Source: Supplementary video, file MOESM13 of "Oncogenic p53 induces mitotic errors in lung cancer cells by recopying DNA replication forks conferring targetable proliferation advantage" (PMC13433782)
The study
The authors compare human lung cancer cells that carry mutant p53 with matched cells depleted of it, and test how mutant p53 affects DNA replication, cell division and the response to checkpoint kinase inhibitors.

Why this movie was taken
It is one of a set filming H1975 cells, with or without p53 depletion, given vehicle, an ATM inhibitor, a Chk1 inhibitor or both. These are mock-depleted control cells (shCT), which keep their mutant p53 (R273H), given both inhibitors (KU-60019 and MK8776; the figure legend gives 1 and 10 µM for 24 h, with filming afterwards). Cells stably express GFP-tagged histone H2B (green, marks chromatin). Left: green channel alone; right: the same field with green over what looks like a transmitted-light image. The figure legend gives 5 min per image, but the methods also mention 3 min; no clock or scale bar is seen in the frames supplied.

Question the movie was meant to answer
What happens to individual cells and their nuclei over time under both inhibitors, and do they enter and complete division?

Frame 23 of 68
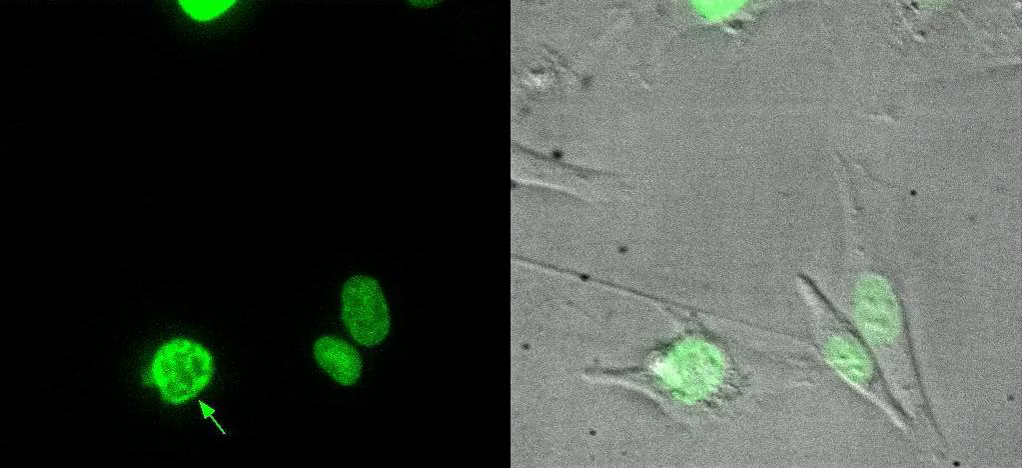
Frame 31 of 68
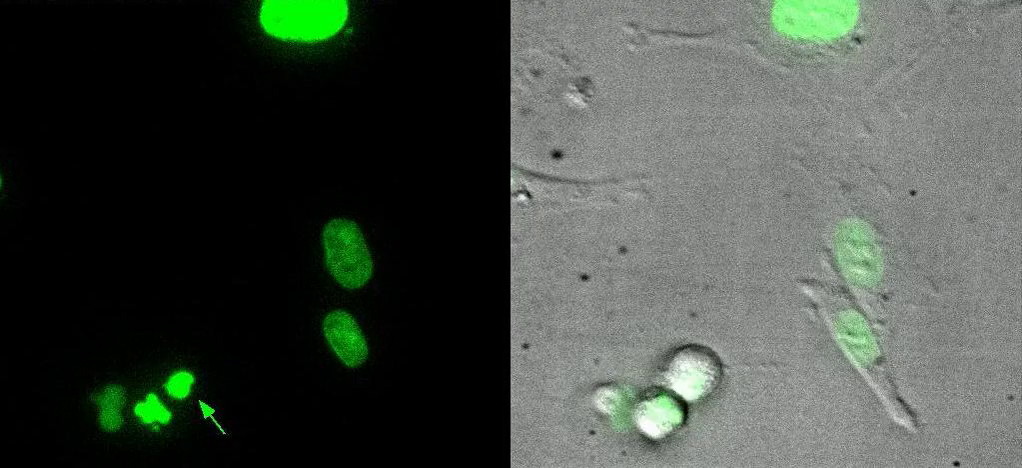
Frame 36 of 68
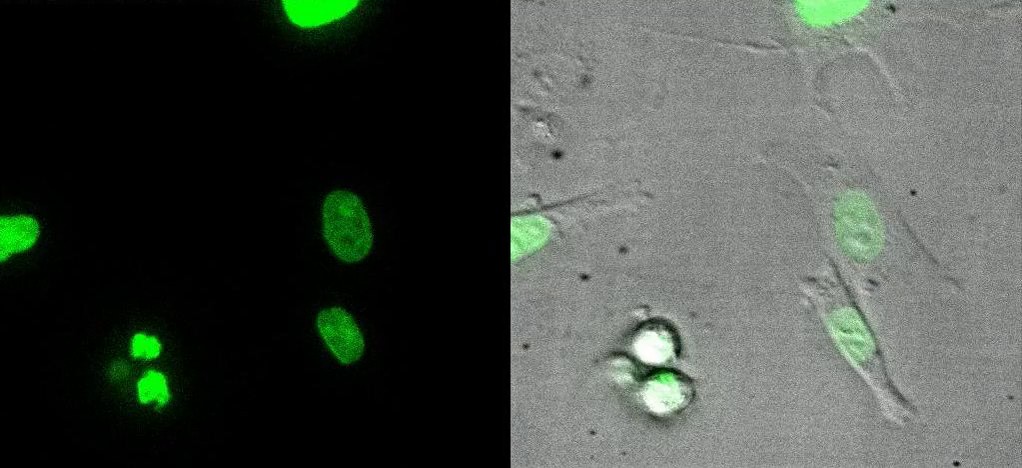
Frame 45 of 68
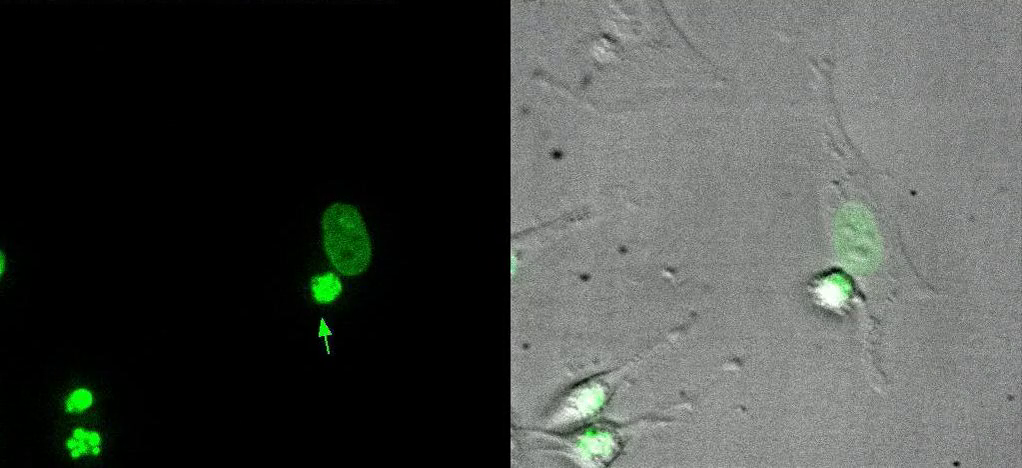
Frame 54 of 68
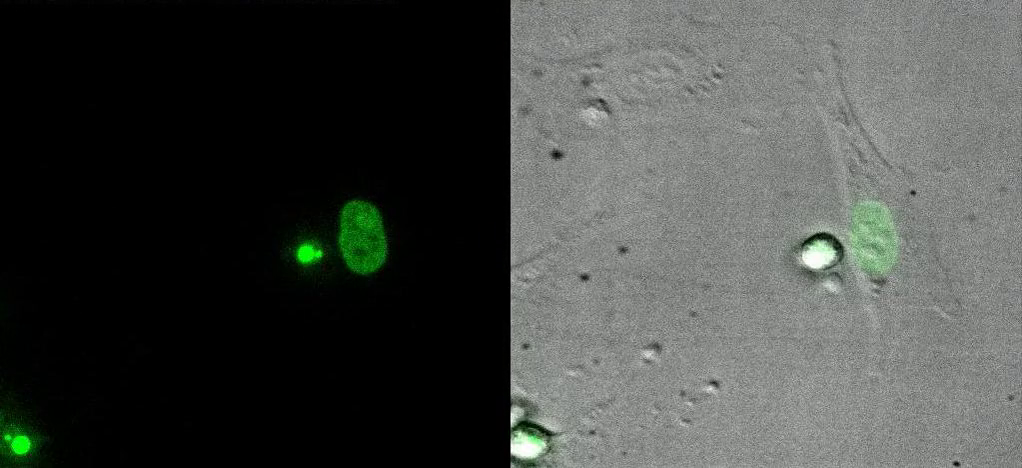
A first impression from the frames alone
Daughters throw out long radiating processes while their chromatin stays packed. Seen: both daughters are round at frame 37, show only short processes at 39, and by 41 carry many long, thin, radial processes. Throughout, H2B-GFP stays a beaded rosette in one and a dense body in the other. Known: after a normal mitotic exit, re-spreading and chromatin decondensation usually go together as CDK1 activity falls. Inference: cortex and adhesion may have exited mitosis while the nuclei did not re-form. Alternatively, the processes are apoptotic protrusions or old retraction fibres uncovered as the bodies shrank, so the notes' word 'spreading' may be wrong.

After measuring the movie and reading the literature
Dying daughter cells sprout long threads after division
In one pair of sister cells born under ATM plus Chk1 inhibition, both rounded bodies with clumped chromatin put out long thin threads, but one of the two had already flattened and enlarged its chromatin before collapsing, so this looks like death soon after division, although no death marker was filmed.

No marker for caspase activity, membrane or nuclear envelope was filmed, so cause of death, origin of the threads and envelope state are untested. All of this rests on one sister pair in one movie.

The large lower cell divides at frame 30. The first reader saw its daughters, round at 37, carrying long thin processes by 41 with dense chromatin, and proposed that cell body and nucleus had left mitosis separately.

The processes are real in 2 of 2 daughters. Both are smooth at 36-38, spiky at 39 and strongly threaded at 40-41. Texture joined to the bodies rises from 23 px, reach 9 px, at 38 to 569-715 px, reach 59-69 px, at 40-41. This measure is imperfect: it peaks at 33, when one daughter is flat, and a cruder version showed no clear step. After 41 the bodies slide away from fixed tips while a neighbouring nucleus stays still, so later strands are stretched tethers. Chromatin in this window is compact in both.

The proposed meaning fails on earlier frames for 1 of 2 daughters. At 33-35 the lower one flattened and its H2B area about doubled (538 to 1106 px; 416 to 885 at a stricter threshold), then fell to 697 px by 38 as it rounded again. Spreading and chromatin enlargement came and went together. A floating corpse overlapping it adds uncertainty. The upper daughter enlarged little and later became spindle-shaped, so for it the original idea stays open.

In DMSO, 2 of 2 divisions gave daughters that spread with short processes while nuclei grew. A third dying cell in the inhibitor movie went from interphase to clumped chromatin with only short spikes and a tail, and a dying cell under Chk1 inhibitor had a bleb and a tether. Threads are thus not a constant part of death here, and 0 of 4 other movies repeat the event.

The best explanation, by inference, is apoptosis soon after division, with threads formed by rounded dying bodies and then drawn out. The missing blebbing phase and the spindle-shaped sister speak against it; old retraction fibres or the earlier footprint may supply part of the strands.

The paper plots death after mitosis in single-cell bars (Fig. 7B), while the passages read stress arrest or death before mitosis and do not mention processes. Beaded protrusions and substrate-bound remnants of apoptotic cells are known. Only the order of events in this pair is left as new.

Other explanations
1) Cortex and adhesion exit mitosis while nuclei fail to re-form (first reader): about 10%. For: the upper daughter never enlarges its chromatin much (494 to 642 px) and becomes elongated; it alone keeps this idea open (1 of 2). Against: the lower daughter spread WITH chromatin enlargement and lost both together. Envelope not testable.
2) Retraction fibres from mitosis, or the footprint of the 33-35 flattening, uncovered by shrinkage: about 30% for a part of the strands. For: faint lateral lines at metaphase, fixed tips, reach of 51 px at frame 33 close to the 59 px at 41. Against: no strands at 36-38, and strands at 40-42 run to the left edge and upper right, outside the area covered at 33-35. Sub-resolution fibres are not excluded.
3) Ordinary daughter spreading: about 5% as the full account. For: DMSO daughters also show short radial processes. Against: their nuclei grew from 527-569 to about 1100-1400 px within about 7 frames while mean signal fell from about 210 to 115-130.
4) Imaging artefact: below 3%; strands persist over consecutive frames with fixed dust and stable neighbours.

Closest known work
Nearest opened: PMC4490561, beads-on-a-string protrusions of apoptotic monocytes. Same: long beaded protrusions from dying cells, nuclear material kept in the body. Differs: monocytes; its authors did not find beaded apoptopodia in squamous or cervical epithelial cells. 
PMC12528690 (opened): apoptotic retraction leaves an F-actin-rich 'footprint of death' that rounds into substrate-bound vesicles in A431, HeLa, MEF and HUVEC. Same: fibres and beads left fixed on the substrate. Differs: the footprint stays within the original cell boundary; here strands appear after rounding, though partial overlap with earlier footprint is not excluded. 
PMC7530791, PMC4279392 (abstract openings only): Chk1 inhibition and mitotic catastrophe; processes not examined by me. PMC8490981 (abstract only): cortical actomyosin at mitotic exit. 
PMC13433782 (source, opened): plots post-mitotic death. 
Left as new: only the order of events in one lung cancer sister pair, threads appearing after rounding and chromatin collapse.

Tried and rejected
Ring-texture measure: showed no clear step at 39-41 and was replaced because corpse and arrows shifted its centre; the replacement was made after seeing this, so it is supportive rather than independent. First script failed on an import. Threshold 110 merged the lower daughter with the corpse at 33-35; 170/200 and 60% of peak used instead. Objects of about 117-190 px in the lists are burnt-in arrows. Brightness-based decondensation not used in the main movie (saturation). Searches on re-spreading in apoptosis, epithelial apoptotic spikes and uncoupled mitotic exit gave no direct match.

